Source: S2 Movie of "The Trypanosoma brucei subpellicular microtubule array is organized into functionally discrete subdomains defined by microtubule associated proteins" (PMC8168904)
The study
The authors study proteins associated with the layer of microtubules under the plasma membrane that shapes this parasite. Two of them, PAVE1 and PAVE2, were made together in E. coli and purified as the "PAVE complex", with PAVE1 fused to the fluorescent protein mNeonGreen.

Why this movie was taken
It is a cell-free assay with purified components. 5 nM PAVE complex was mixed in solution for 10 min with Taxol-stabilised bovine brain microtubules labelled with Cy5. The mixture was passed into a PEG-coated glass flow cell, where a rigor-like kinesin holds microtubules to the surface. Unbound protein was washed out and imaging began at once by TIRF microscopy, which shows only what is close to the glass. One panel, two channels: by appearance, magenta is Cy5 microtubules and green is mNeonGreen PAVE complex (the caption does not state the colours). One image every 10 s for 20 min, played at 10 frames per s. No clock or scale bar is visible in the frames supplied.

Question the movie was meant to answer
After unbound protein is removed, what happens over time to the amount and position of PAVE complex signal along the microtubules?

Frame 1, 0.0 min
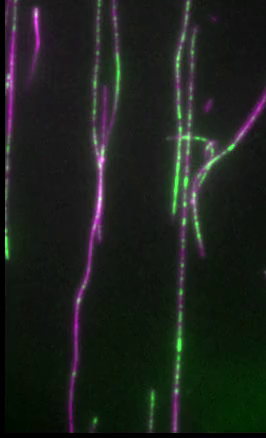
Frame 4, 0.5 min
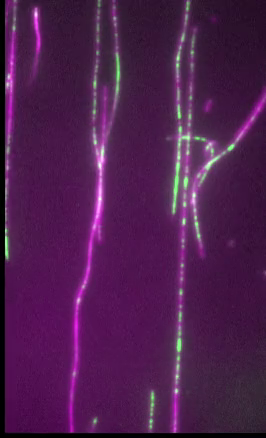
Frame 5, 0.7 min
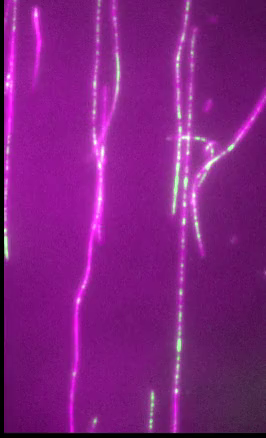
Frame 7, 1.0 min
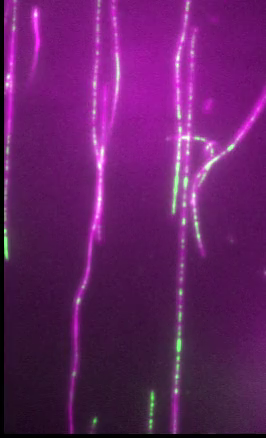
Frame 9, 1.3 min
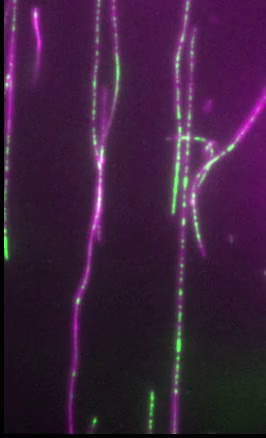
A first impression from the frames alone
The longest or brightest PAVE stretches are often at or near one microtubule end. Frames: several separate filaments carry their richest PAVE stretch at or near a visible end, and these ends show no obvious erosion or growth in 20 min. Other ends, such as the lower tip of the right-hand bent microtubule, are poor. Known: earlier work places PAVE1 function at the posterior of the trypanosome array, where microtubule plus ends are concentrated. Inference: loading could start at one polarity end and spread inward before the wash, or the end lattice could differ. Only a few ends are in view and polarity is unmarked.

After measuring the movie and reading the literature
No overall microtubule-end enrichment of PAVE detected
A few microtubules carry a bright stretch of the parasite protein PAVE at one end, but only 2 of 25 measurable ends in two movies were in the top tenth of what chance placement of the same patches gives, so no general end preference was detected.

The claim needs polarity-marked filaments, many ends, and loading seen from the start. Polarity cannot be had from these movies, so a preference for one polarity end stays untested. The other two could be examined in small samples.

PAVE1 works at the posterior of the trypanosome array, where plus-ends gather, and in cells new PAVE1 appears there first (Fig 3). The first reader saw the longest or brightest PAVE stretches near ends of bovine microtubules and suggested end-first loading or a different end lattice.

Individual examples are there. The left-edge microtubule is about three times richer in its last 3 um than elsewhere, and one filament in S1 about 2.4 times. Patches hold their place for as long as they are in view. The upper-left tail is weaker evidence, as it enters the TIRF field only near frame 62.

The general pattern was not detected. Of 25 ends measurable with a 1-um window, 2 lie in the top tenth of chance placements of the same profile, and 5 in the bottom tenth. Mean end/rest signal is 0.77-0.99 by window, inside the chance range; a preference shared by most ends would have been seen. The most direct form of the claim, that the longest bright run sits at the end, holds in 4 of 13 against 2.3 expected (p=0.17). That leans the reader's way but does not establish it.

Loading is visible only in S1. In its end-rich filament the end section does load before the next inner ones, which favours end-first loading. Other filaments do not agree: the hook's tip loads later than inner sections, and the order is irregular along the mid filament. No inward-moving front was seen, and a patch beside the rich end fills towards the end. The end-lattice cause was not tested. Cy5 dimness does not account for the patches, since the relation changes sign between filaments.

The best reading is the authors': static patches at particular lattice sites, some of them terminal. They consider PAVE unlikely to be a plus-end binder, yet already suggest it may recognise irregular lattice concentrated at growing ends. EB1, SSNA1 and CSPP1 are printed precedents for proteins that prefer end-derived or damaged lattice. What is added here is an end count, with a null result. A mild bias or a small class of special ends remains possible; 28 ends, mostly on cropped filaments, cannot exclude it.

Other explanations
1. A minority of ends, perhaps of one polarity, have a special lattice (about 17%). For: 2 strongly rich ends, rich at every window; longest-run count slightly above chance. Against: 2/25 is the chance count; many bare tips. Decisive test (polarity marks, both ends visible) cannot be run here.
2. Loading starts at an end and spreads inward (about 7%). Testable only in S1. For: diagonal end is brightest in frame 1 (122 vs 72, 73, 56) and reaches half-rise earlier than the next inner sections (11, 9 then 15, 21, 21); S1 mid end sections 13, 9 against 14, 11, 19, 16. Against: order is not monotonic (diagonal far sections 10 and 8; mid inner sections 10 and 9); hook tip half-rises at 14, later than inner sections at 2-4; rod ends give 15 at one end and no measurable rise at the other, with inner sections 8-35; diagonal end peak stays at px 3-4, and the neighbouring patch, first bright at px 22, fills towards the end. In 4 of 4 complete-tip or long filaments examined here no moving front was seen, but S2 itself was loaded before imaging.
3. Cy5-poor segments bind more PAVE (about 3%). For: rho -0.55 S1 diagonal, -0.60 upper-left, also -0.43 to -0.60 in three short S1 filaments. Against: +0.52 S1 rod, +0.46 S1 hook and newcomer1, +0.43 S1 long; S2 between-filament rho -0.03.
4. Imaging artefact (about 1%): affects the upper-left tail before frame 62 and perhaps lifted dark tips; cannot make the stable left-edge patch.

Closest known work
Nearest: PMC8168904 (source, opened) has the same static patches and the end-irregularity hypothesis; what is left is only my end scoring, a null result on 28 ends.
PMC6742484 (opened, passages): EB1 is often localised at stabilised GMPCPP microtubule ends and prefers tapered or disrupted lattice, with polarity marks. Differs: EB1, GMPCPP, ends and structure measured.
PMC8798045 (opened, passages): SSNA1 stretches initiate at growing ends; SSNA1 is enriched where tubulin signal is low on Taxol microtubules. Differs: growing ends; the Cy5 relation here is inconsistent.
PMC9948759 (opened, passages): 5 nM CSPP-L accumulates at discrete sites on Taxol microtubules and binds damaged lattice. Differs: luminal protein.
PMC2761489 (opened, passages): EB1 shows no end localisation on microtubules that are not growing.
PMC10883673: EB1 at protofilament edges; abstract only.

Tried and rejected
End depletion: pooled KS p 0.001 (10 px) before tip alignment, and 5/20 bottom-decile ends (p=0.04) after it. Not claimed: one of four windows, uncorrected, pooled ratio inside the null, and lifted tips could dim both colours.
Inward front in S1: an automatic half-height jumped from px 9 to 25 in the diagonal filament; profiles show a separate neighbouring patch brightening. The earlier half-rise at the diagonal end stays as evidence against me.
Cy5-poor/PAVE-rich relation: sign varies.
Fig 6F could not be measured by script.
Limits: hand-placed waypoints; crossings may mix filaments; compressed 8-bit video; one field per movie; circular shift wraps the unseen side of cropped filaments.

